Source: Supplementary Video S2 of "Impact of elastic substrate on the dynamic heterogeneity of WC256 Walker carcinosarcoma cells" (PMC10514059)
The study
The authors film single migrating cells of the adherent subline of rat WC256 Walker carcinosarcoma on fibronectin-coated glass or on fibronectin-coated elastic polyacrylamide (40 kPa). They sort cells in each frame into mesenchymal, polygonal/bigonal or amoeboid classes from shape and behaviour, and measure speed, turning and shape.

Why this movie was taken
It gives examples of cells that the authors class as mesenchymal, on rigid glass, with no added chemical or physical stimulus. It is label-free brightfield (10x objective), so there are no fluorescent markers. Six separate fields are tiled in two rows of three; the panels are unlabelled, and some fields contain additional cells or debris. Frames are 90 s apart; the printed clock (minutes:seconds) runs from 00:00 to 120:00. Recording began about 1 h after seeding, but the clock need not start there. Scale bar 50 µm.

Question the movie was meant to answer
How do cells placed in this one class look and move over time, and how alike are they?

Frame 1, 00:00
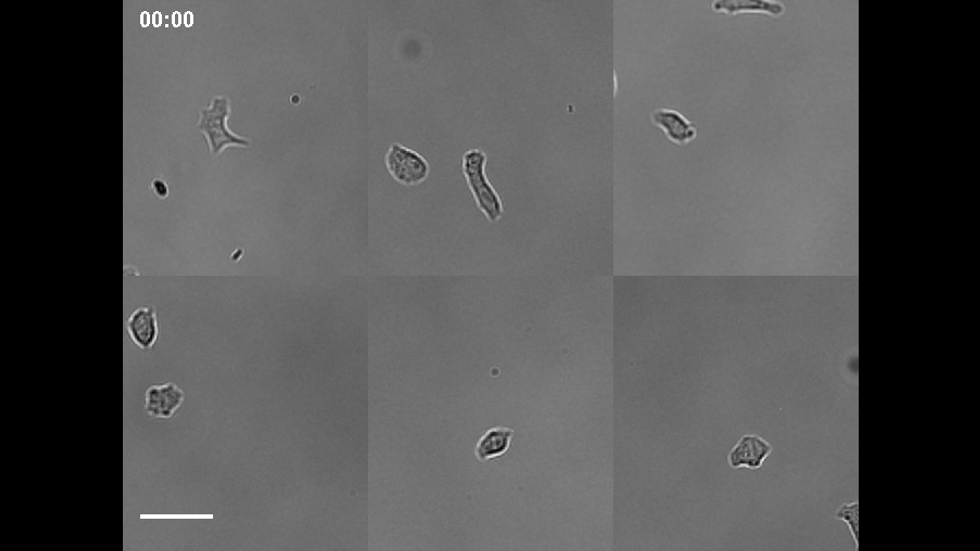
These are single Walker carcinosarcoma cells, each free to crawl over rigid, fibronectin-coated glass without a gradient to follow. In adherent cells generally, integrins grip fibronectin and link it to actin; actin polymerisation pushes the front out, and myosin II pulls the cell body forward and peels off the rear. The balance of protrusion, adhesion and contraction sets both shape and speed. The movie asks how uniformly cells grouped as mesenchymal strike that balance.

At the start the cells already differ widely. The upper-left cell is spread thin, giving little contrast, and its margin curves inward between pointed tips, as expected when a contractile cortex is stretched between a few anchored sites. In the upper-middle field one cell is drawn out to about 50 µm, probably along a front–rear axis, beside a compact ovoid neighbour. The lower-middle cell is a short spindle, the lower-right one is polygonal, and one lower-left cell carries several short lobes around its edge, with no obvious single front. The darker, bright-rimmed cells are probably thicker and less spread.

Adhesions and actin are unlabelled, and one frame cannot show direction, so which ends lead, and whether these shapes are lasting types or passing phases, remains open.

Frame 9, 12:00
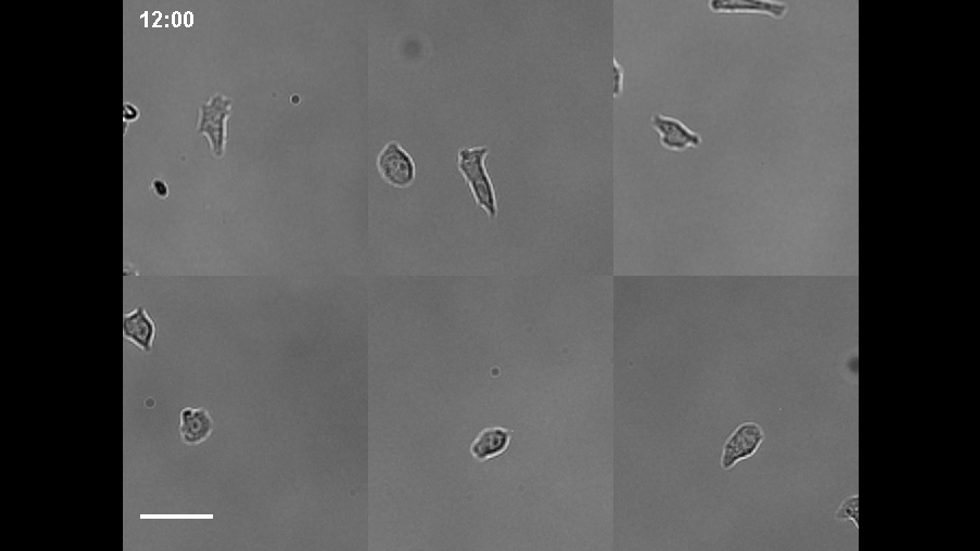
The lobed lower-left cell is the fast crawler of the group: over 12 minutes it covers nearly 30 µm (about 2.4 µm/min net) on a fairly steady heading, staying short and compact. The dark spot at its margin remains on the trailing side, so the cell does have a lasting front and rear, which its many lobes hid at the start. Its adhesions probably turn over quickly enough for contraction to keep the rear moving.

The other cells mostly reshape with little travel. The upper-left cell's long side process creeps in only about 5 µm in the first nine minutes, then vanishes between 10:30 and 12:00, while its body stays put and its lower corner draws out into a taper. Slow yielding before sudden loss suggests that tension pulled a weakening adhesion free. The long upper-middle cell fans out at one end and narrows at the other, as if becoming front and tail, but advances little. The lower-right cell turns from polygon to teardrop within minutes, so at least some outlines are passing phases. Active remodelling is evidently not the same as efficient migration.

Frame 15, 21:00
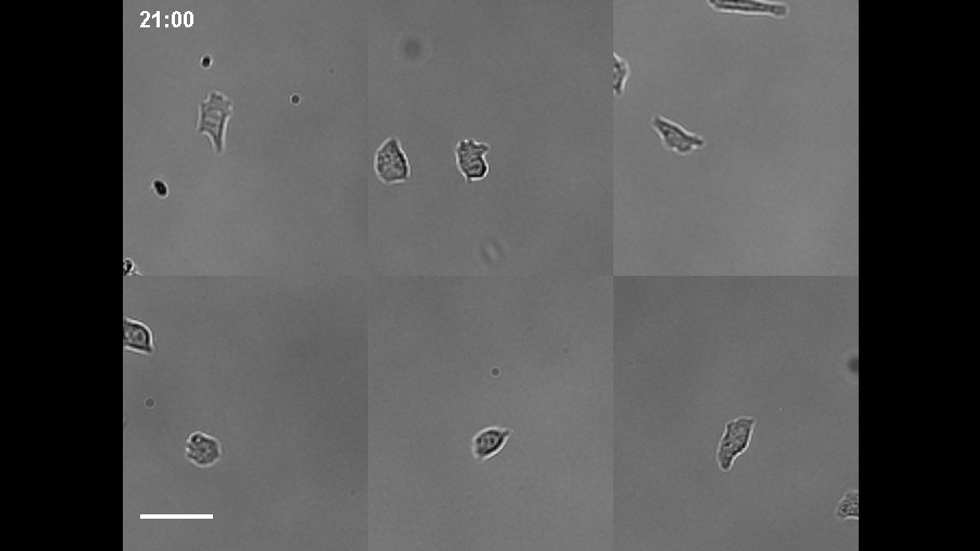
The long upper-middle cell releases its tail, which supports the front-tail reading. Up to 16:30 its tapered rear creeps in about 5 µm, hardly faster than the front advances. By 18:00 the tip has jumped about 14 µm, and by 21:00 the cell has shortened from about 50 to 30 µm. The broad opposite end stays lobed and has advanced only about 6 µm, so most of the body's displacement comes from the rear catching up. The slow-then-sudden timing suggests that myosin II tension built against the rear adhesions until they gave way, though a local burst of contraction could look the same. This cell therefore moves in steps.

The lower-left cell instead keeps crawling at about 2 µm/min on short, changing lobes, with its marked side still behind, while its path bends by about 35°. It never builds a long tail, consistent with continuous rear release. The upper-left and lower-middle cells keep their pointed ends and hardly travel, probably still anchored there. The lower-right cell lengthens slightly and regains corners, reinforcing that outline is a passing state.

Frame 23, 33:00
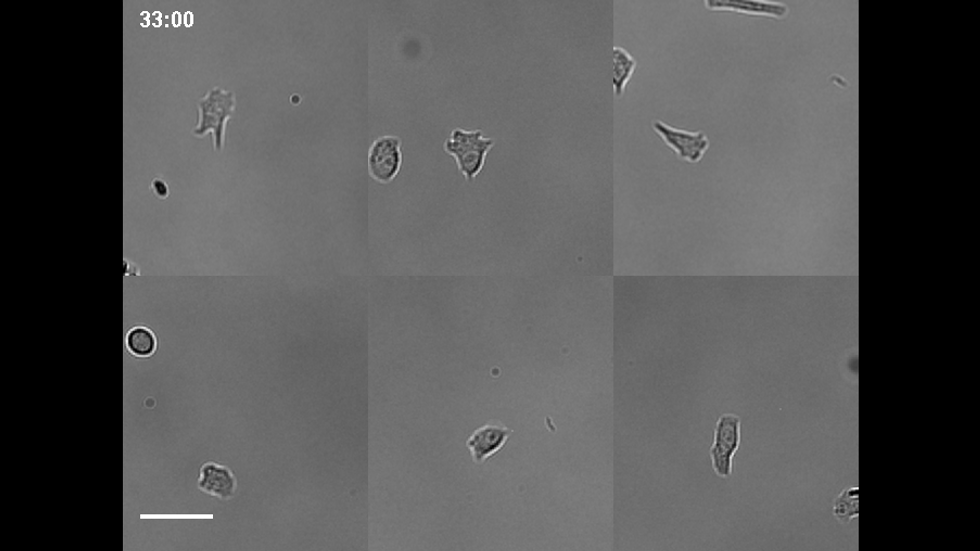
The upper-middle cell rebuilds its front after releasing its tail. Its leading end pushes out several lobes and widens from about 23 to 33 µm, advancing 6-7 µm while the opposite end narrows and hardly moves. The cell lengthens to about 35 µm, which fits the stepwise cycle: freed from rear tension, actin-driven protrusion resumes, and a new tail forms where adhesions probably still hold. The upper-right cell also becomes a wedge, with a broad lobed end and a thin tail, but travels little. The lower-right cell stretches to about 45 µm in another way: its narrow end extends about 5 µm while the broad end stands almost still, and the whole cell slips some 7 µm sideways, so that narrow end is probably not just a passive anchor.

The lower-left crawler covers another 23 µm or so (about 2 µm/min), its marked side still trailing, so its polarity outlasts its changing lobes. The upper-left cell stays put, its margin more deeply notched between a thin tail and a side process, as expected for tension between anchors.

At the edge of the crawler's field, a bystander withdraws its pointed ends and by 33:00 is a sphere about 20 µm across. It may be entering mitosis, but simple loss of adhesion could look the same.

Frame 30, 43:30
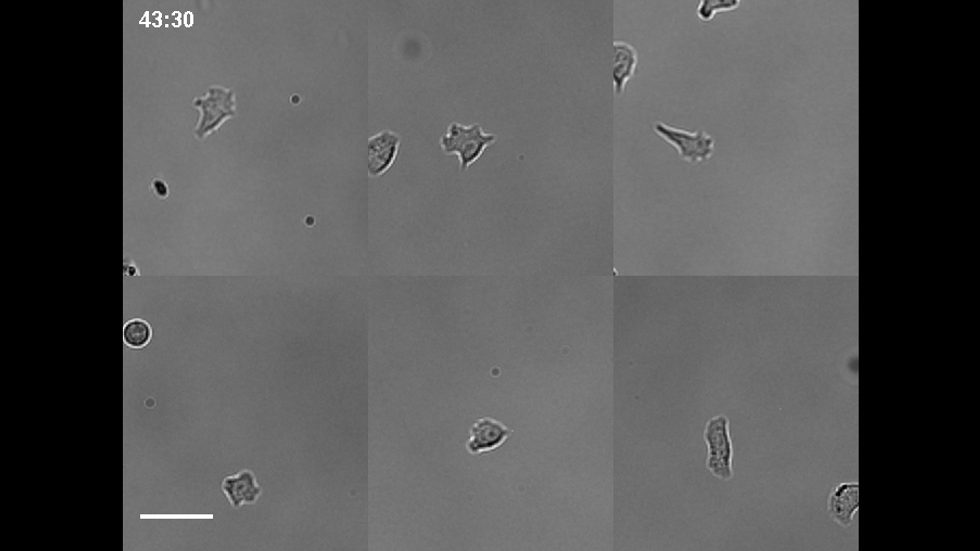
The upper-left cell loses one of its two anchors. Its thin tail is still drawn out at 40:30, has collapsed to a stub by 42:00 and is gone by 43:30, leaving the former side process as the main drawn-out end. Sudden release after a long hold fits adhesions failing under myosin tension. The cell body barely moves, so release alone does not produce travel.

The upper-middle cell's rear creeps forward about 7 µm, while its front gains only about 4 µm and spreads sideways to nearly 38 µm between diverging points. Protrusions are probably pulling against one another, diluting its single axis. The upper-right cell keeps its tail tip fixed and its front advances only about 4 µm.

The lower-left crawler turns, swinging its heading by roughly 50° back past its original course. It holds about 2 µm/min until 37:30 but slows to about 0.9 µm/min from 39:00 to 42:00, as it extends a side lobe, then moves off with a star-shaped outline. Its thick, dark rear margin shifts round with the heading, so the front-rear axis probably rotates rather than being rebuilt. The round bystander stays spherical and undivided but shifts several micrometres, suggesting weak attachment; mitosis remains possible.

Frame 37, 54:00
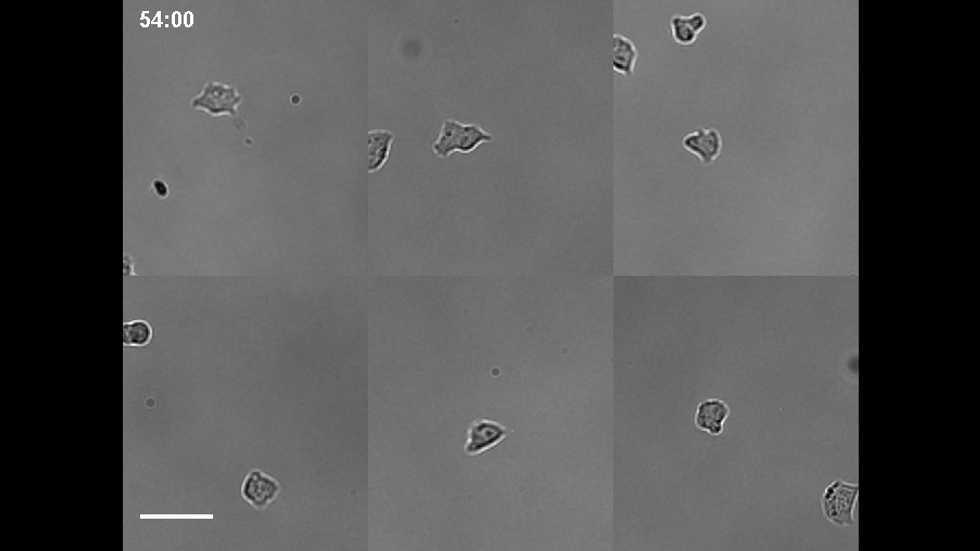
Three cells release a rear adhesion within minutes of one another, in separate fields, so stepwise migration isn't peculiar to the upper-middle cell. The lower-right cell is stretched to about 44 µm and its front is stalled until 48:00; its rear creeps in about 5 µm by 49:30, then jumps 13 µm by 51:00. The front then gains about 10 µm by 54:00, suggesting that the attached rear had been restraining it. The upper-right cell's long-fixed tail snaps in about 15 µm between 51:00 and 52:30, and the upper-left cell loses its last tail in the same interval. Myosin tension overcoming adhesion probably explains all three.

The upper-middle cell absorbs its old rear and one of its diverging front points becomes a taper, turning its axis by roughly a right angle. The lower-left crawler slows to about 1.2 µm/min without growing a tail.

The round bystander looks oval by 52:30 and two-lobed by 54:00, about 20 minutes after rounding. Elongation followed by a cleft strengthens the case for mitosis with cytokinesis beginning, though the field edge cuts off part of it.

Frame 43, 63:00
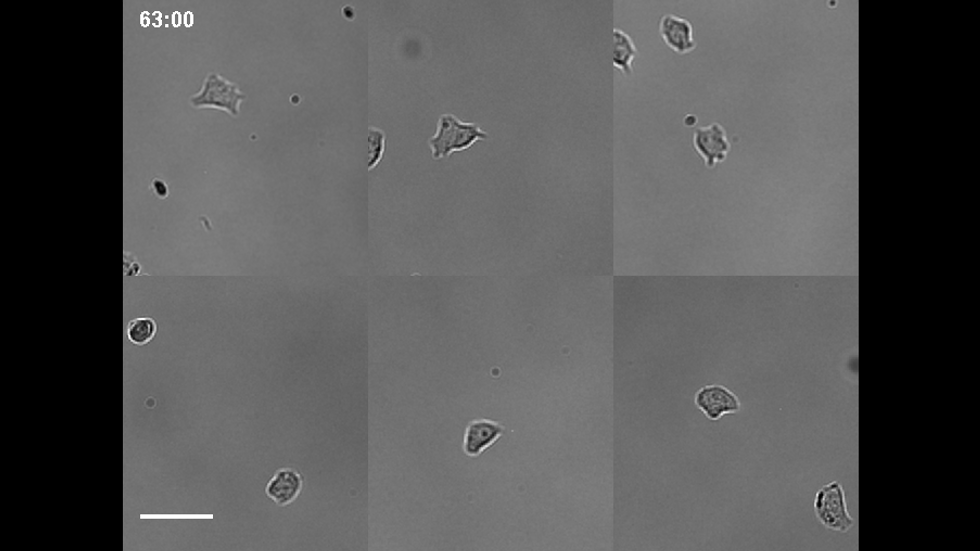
The cells that released tails are now re-spreading, and they do so differently. The lower-right cell broadens from about 22 to 31 µm as a fan, and its front and rear both advance about 10 µm, so with the anchored tail gone, protrusion turns into real travel. The upper-middle cell keeps its new axis: its blunt end widens while the opposite taper creeps in a few micrometres. The upper-right cell retracts a point and gains about 6 µm on the other side, but ends ringed by small lobes with no clear front. The upper-left and lower-middle cells keep their corners and barely travel.

The lower-left crawler makes about 1.4 µm/min until 60:00, then nearly 3 µm/min, so its earlier slowing was temporary. It had withdrawn a side knob by 58:30, perhaps removing a competing protrusion.

The dividing-looking bystander shows two roughly 16 µm spheres, a plausible daughter size, which then overlap into one outline by 60:00. Loosely attached daughters tipping over each other would explain this, but failed cytokinesis or two cells in contact are not excluded.

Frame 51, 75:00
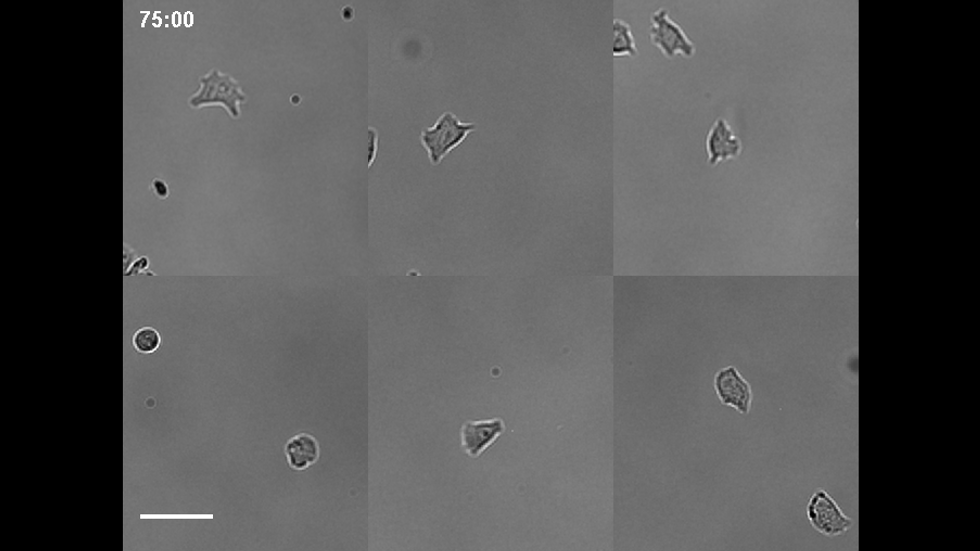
The lower-left crawler stays the most efficient migrant, covering about 27 µm (2.3 µm/min). It swings onto a new heading about 60° from its course at 60:00-63:00, runs near 3 µm/min until 67:30, then slows to about 1.8 µm/min as lobes appear on several sides. Its thick rear margin moves round to stay behind, so turning does not cost it its polarity; speed fluctuates afterwards while the new heading holds, perhaps because lobes compete for actin or adhesion.

The upper-middle cell brings its taper in about 8 µm while the opposite margin gains about 6 µm, confirming the turned axis. Here front and rear advance almost together, without a snap. The lower-right cell travels about 14 µm but narrows from a fan to a 33 µm spindle, drifting largely across its long axis, so elongation alone doesn't reveal direction. The upper-right cell replaces its ring of lobes with two opposed points and shifts about 10 µm. The upper-left and lower-middle cells remain probably anchored at their corners and barely move.

The rounded bystander again shows two overlapping outlines at 66:00–70:30, the fainter one changing sides, favouring loosely stacked daughters over fusion by 60:00. At 75:00 only one circle is visible, so hidden stacking and late re-fusion both remain possible.

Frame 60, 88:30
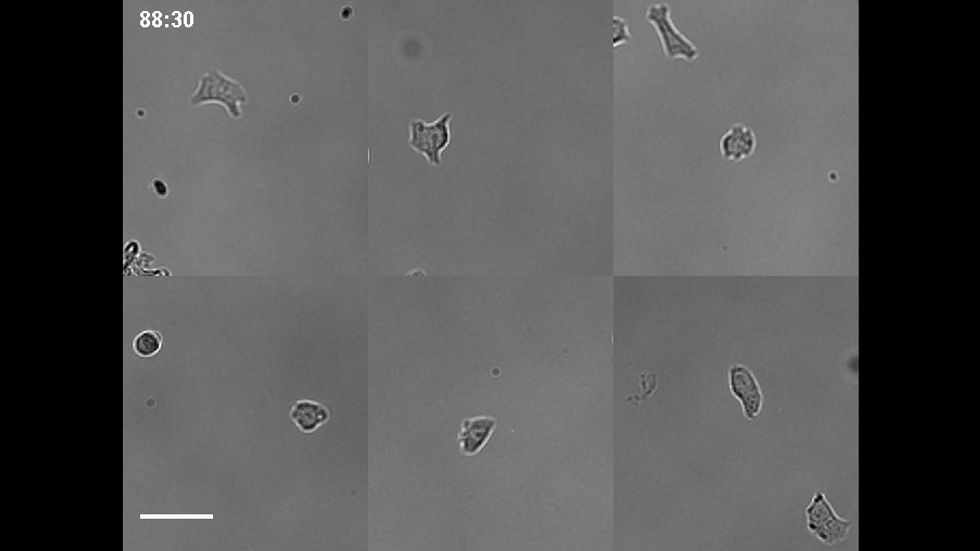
The cells that had looked most firmly held now loosen, each differently. The upper-right cell keeps a drawn-out point until 85:30, then by 87:00 has pulled it in to become a knobbly disc about 24 µm across, its second ring-of-lobes phase. Probably peripheral adhesions gave way under cortical tension; knobs that could be blebs or short lobes leave it without a clear axis. The lower-middle cell gradually gives up a long-held corner after 84:00, its body moving only about 4 µm.

The upper-middle cell retracts its taper roughly 10 µm by 78:00, while its opposite margin creeps forward about 2 µm; that margin then gains about 6 µm by 84:00 before stalling among several competing points. Protrusion roughly doubles in pace after release, consistent with relieved rear tension. The lower-right cell shifts about 9 µm, oblique to its long axis. The upper-left cell smooths into a crescent without travelling.

The lower-left crawler covers another 25 µm (1.9 µm/min), tail-free as before. In the bystander, a faint second outline reappears by 76:30, at 81:00–82:30 and from 85:30, arguing against complete re-fusion at 75:00, though a large bleb could mimic a stacked daughter.

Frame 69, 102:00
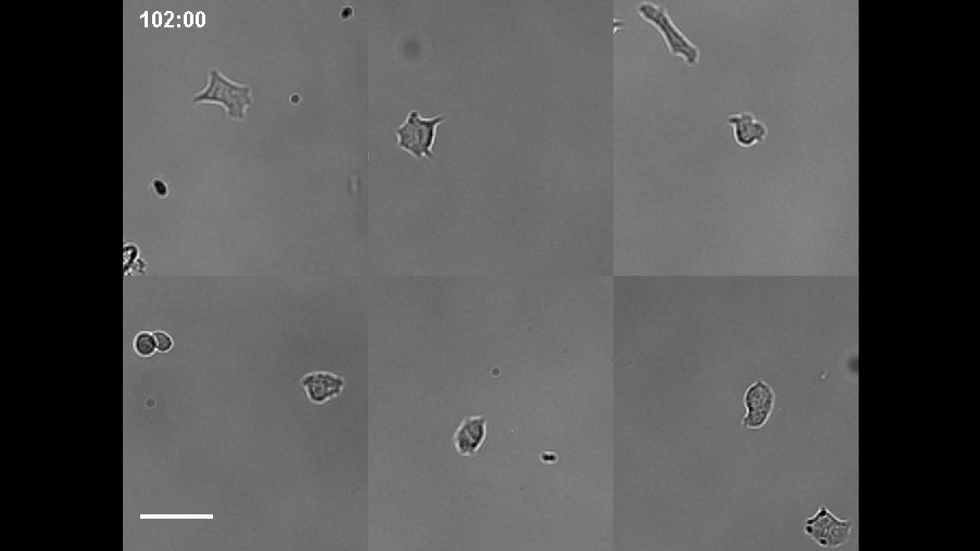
The upper-right cell regains polarity after its second ring-of-lobes phase. It stays a disc until about 90:00, pushes out a pointed protrusion by 91:30, then broadens that side into a lobed front; the trailing point draws in about 7 µm between 100:30 and 102:00, leaving a rounded rear, and the cell has moved about 11 µm. Probably actin assembly became biased to one side, so the unpolarised state was temporary, lasting minutes.

The lower-right cell travels about 13 µm, now at a shallower angle to its long axis than before, and ends broader and bent, with a small point on its trailing side. The upper-middle cell advances one margin about 9 µm while its opposite spike persists but creeps after it by about 6 µm, so the spike probably slips or regrips rather than holding firm. The upper-left cell re-forms its sharp corners; it and the now more oval lower-middle cell barely travel.

The lower-left crawler makes about 1.6 µm/min, changing outline with only slight changes of heading.

The bystander's overlapping bodies slide apart by 94:30, lie back together at 99:00, then side by side at 102:00. Two distinct round bodies strengthen the daughter-cell reading and weaken fusion or a bleb.

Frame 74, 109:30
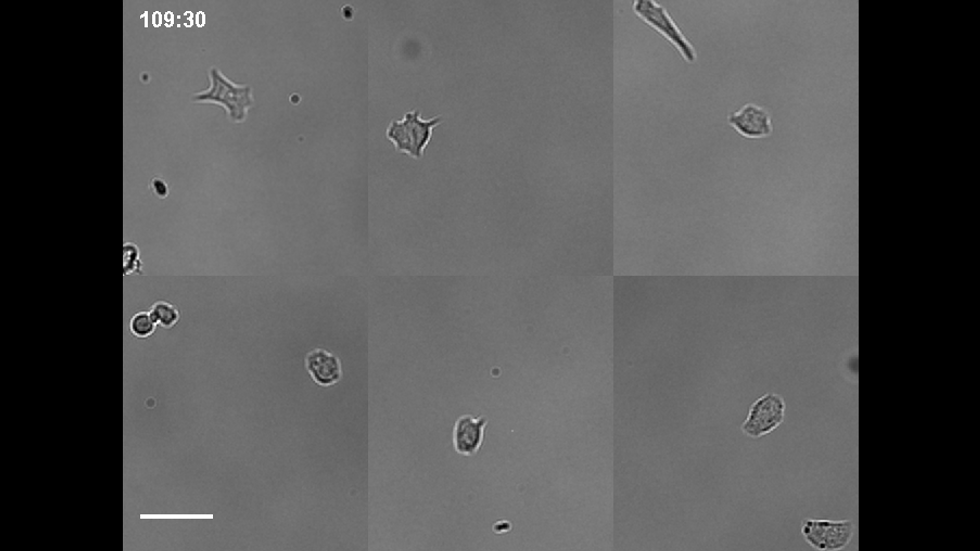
The bystander pair now behaves like two mechanically different bodies, further strengthening the daughter-cell reading. One remains a sphere of about 16 µm, while its partner becomes pointed by 103:30, then elongates and changes outline. From 108:00 they meet only at a narrow neck, and both have shifted about 14 µm the same way while nearby debris stayed put. Probably the partner has begun to regrip the glass and tows the rounder cell; the neck could be a remaining cytokinetic bridge or just a small protrusion.

The lower-left crawler covers about 14 µm (1.9 µm/min) while compacting from a wedge to an oval, so propulsion does not need a particular outline. The upper-right cell's regained polarity proves productive: front and rear both advance about 6 µm as its lobes smooth out. The upper-middle cell gains about 7 µm at its advancing margin but keeps its opposite spike, still stretching. The lower-right cell shifts about 8 µm and straightens. The upper-left and lower-middle cells barely travel, though the latter sharpens one corner into a short spike.

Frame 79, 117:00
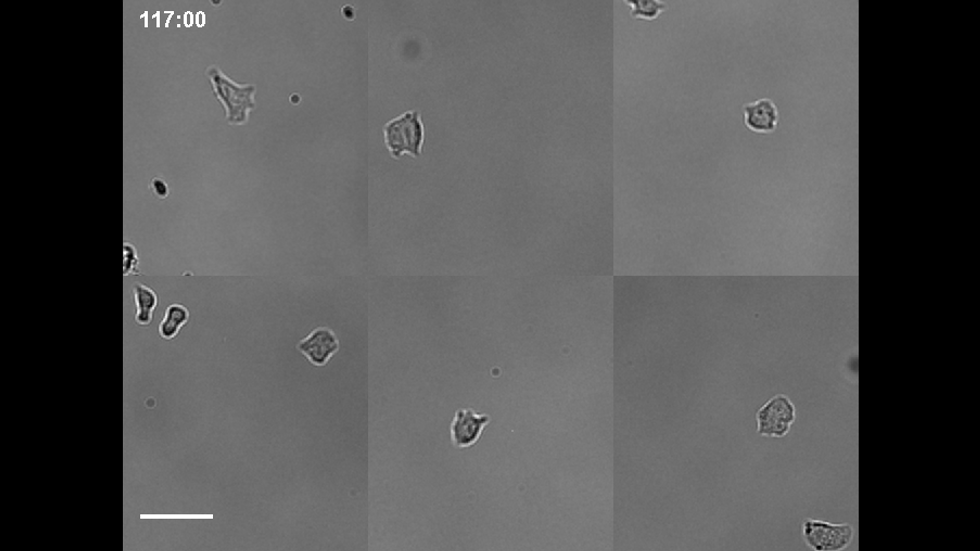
The bystander pair parts, the clearest support yet for completed division. The rounder cell becomes oval by 111:00 and elongates by 114:00, and by 115:30 a gap separates two similar-sized, waisted cells, about an hour after the first cleft. The knob between them apparently stays with the first cell to change shape, so the neck was probably at least partly its lobe. Abscission and renewed spreading would explain this; two touching cells separating is not excluded.

Elsewhere, release dominates. The upper-middle cell's long-held spike goes between 112:30 and 114:00, yet its front advances only 2-3 µm. The elongated neighbour in the upper-right field pulls its tail in about 20 µm between 111:00 and 112:30, and the upper-left cell absorbs a side process by 117:00 with little travel. The upper-right cell absorbs its trailing point by 115:30 and rounds up, yet still moves about 8 µm (1.1 µm/min) in much the same forward direction, so its polarity of movement outlasts its polarised outline.

The lower-left crawler holds its heading at about 1.9 µm/min, now diamond-shaped. The lower-right cell moves about 8 µm while broadening.

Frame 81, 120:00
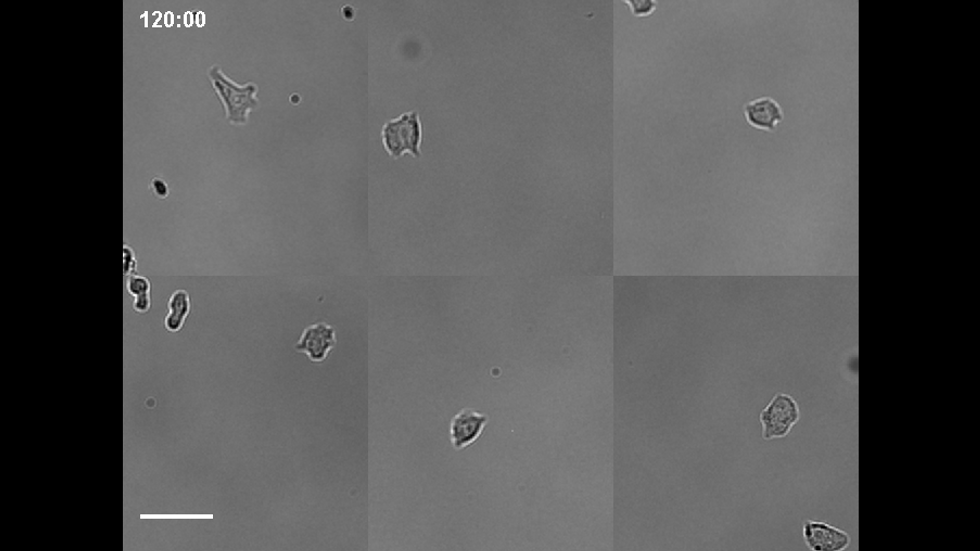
The two separated bystander cells now appear to crawl independently, which supports two separate, living cells and so the division reading. Each moves about 7-8 µm in three minutes (roughly 2.5 µm/min), their paths diverging slightly while nearby debris stays put. Both keep a waist. One bends behind a rounded end; the other pushes out several lobes by 118:30, then smooths into an elongated body. They resemble the small, waisted cells that the authors label amoeboid in a companion movie, rather than the spread cells featured here. Contraction at the waist may help shift cytoplasm forward, but the movie cannot show this, and weak attachment could add drift.

The lower-left crawler turns from diamond to many-lobed and slows to about 1.1 µm/min, within its usual fluctuations. The lower-middle cell draws in small side lobes, leaving two tapered ends with little travel. The lower-right cell moves only 2-3 µm, and the upper cells barely shift.

Over two hours, cells placed in one class have thus ranged from persistent crawling, through stepwise stretch-and-release, to near-stationary remodelling. They probably differ in how adhesion, protrusion and contraction are coordinated.

